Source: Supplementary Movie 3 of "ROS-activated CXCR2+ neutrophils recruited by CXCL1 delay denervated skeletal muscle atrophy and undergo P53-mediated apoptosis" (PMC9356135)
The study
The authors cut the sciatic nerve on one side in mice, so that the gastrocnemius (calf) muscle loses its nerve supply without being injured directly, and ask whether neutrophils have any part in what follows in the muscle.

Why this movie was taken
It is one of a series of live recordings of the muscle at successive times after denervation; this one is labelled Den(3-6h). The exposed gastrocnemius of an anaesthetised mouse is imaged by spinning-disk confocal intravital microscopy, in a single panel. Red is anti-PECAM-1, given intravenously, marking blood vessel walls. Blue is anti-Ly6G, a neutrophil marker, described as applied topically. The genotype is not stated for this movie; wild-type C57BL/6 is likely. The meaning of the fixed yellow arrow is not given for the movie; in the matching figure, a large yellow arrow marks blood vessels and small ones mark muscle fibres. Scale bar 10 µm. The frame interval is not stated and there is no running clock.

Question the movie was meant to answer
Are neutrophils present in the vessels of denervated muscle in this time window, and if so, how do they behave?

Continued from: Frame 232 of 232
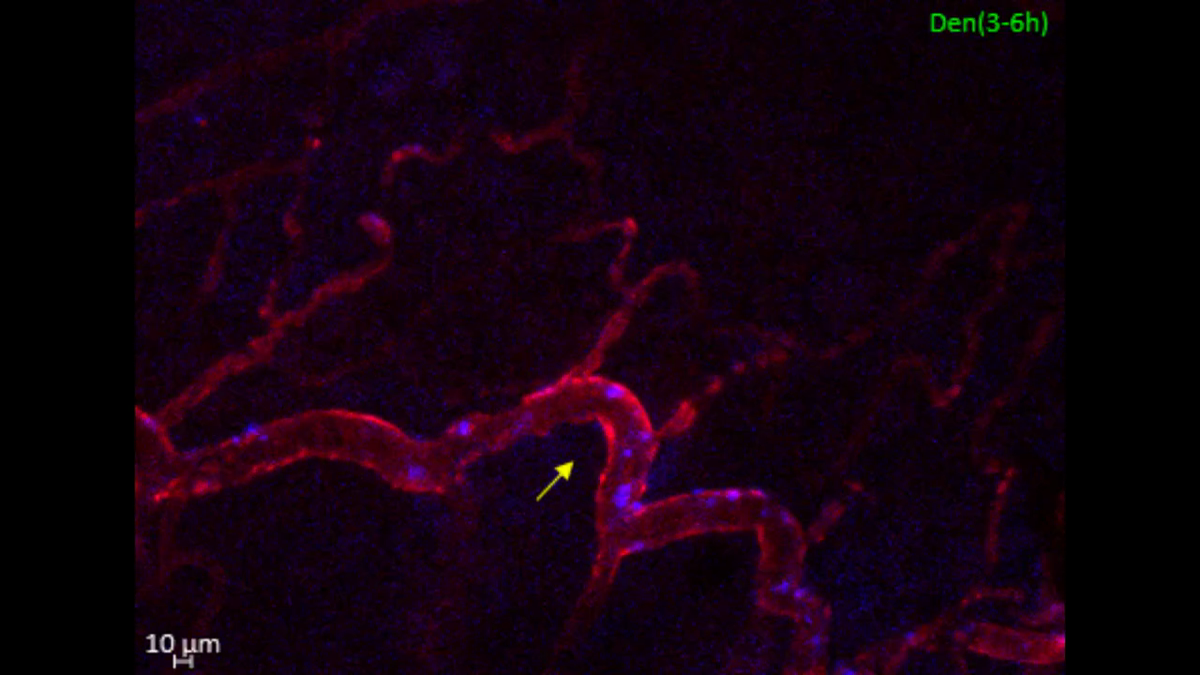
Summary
A venule in calf muscle carries neutrophils past its endothelium a few hours after the nerve was cut; most roll on, and some are held, usually for a time. In other tissues, selectins slow neutrophils and integrins arrest them; neither was labelled here. With no clock, times are frame numbers. At frame 1, Ly6G-positive cells already lay in the PECAM-1-outlined vessel, and one near the branch point stayed to the end. Rolling cells move about 20 to 35 µm per frame, almost all from fork through curve to wide segment; one is followed the whole way in frames 35–55. Some stop: the crest cell at frame 27, which stays; a cell on the connecting segment at about frame 188, which stays; and one above the fork at about frame 134, which creeps some 15 µm and then detaches at about frame 183. Others, such as a cell far along the wide segment (frames 31–75) and one at the bend beyond the fork (frames 87–110), are also lost again. Detectable stationary spots rise only modestly, from roughly 13 to 17, with gains mostly around the fork. Vessel calibre did not visibly change, and no crossing was seen.

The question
Yes: neutrophils are present in vessels of denervated muscle in this window, from frame 1 to frame 232. They roll, arrest, creep and let go. Rolling direction is well supported, because cells can be linked from frame to frame in frames 35–55, 87–95 and 205–213; true speeds are not known, since the frame interval is not. Arrest is well supported by the crest and branch-point cells. No neutrophil is seen leaving, although one focal plane could miss it. The study's companion movies appear to show the same vessel: counted the same way, almost no cells are held at 0–2 h, a handful at 2–3 h, and 30 or more at 6–12 h, so this window sits within a slow build-up. Longer surgical exposure and more antibody labelling would rise over the same hours. Without a sham or innervated muscle, neither the behaviour nor the build-up can be attributed to denervation alone.

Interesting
A slowing zone at the fork: rolling steps are typically about 19 µm there and in the limb, against 28 to 29 µm in the segments just before and after, and it is where one roller arrested and the angle of the fork gained a resident cell. Lower shear at the confluence or locally richer selectin could explain this. I am confident of the slowing, not the cause. Fast imaging with flow tracers, P-selectin labelling and selectin blockade would test it.

Crawling both ways: the cell held above the fork crept about 15 µm with the flow, roughly a hundred times slower per frame than rollers, while the crest cell shifted about 7 µm against the flow between frames 96 and 232 after correction for tissue drift. On cultured inflamed endothelium, about half of crawling neutrophils move against flow, which needs ICAM-2 (PMC10503216). Confidence is good for the first and moderate for the second, since a change of cell shape could contribute. Three-dimensional tracking with and without Mac-1 or ICAM-2 blockade would decide.

A persistent spot away from the main vessel: a small Ly6G-positive spot among faint capillaries is present throughout, with only weak PECAM-1 around it. It could be a neutrophil lodged in a poorly labelled or out-of-focus capillary, a tissue neutrophil or bound antibody. I am sure it persists, not what it is. Z-stacks with a plasma tracer, a neutrophil reporter and an isotype control would distinguish these.

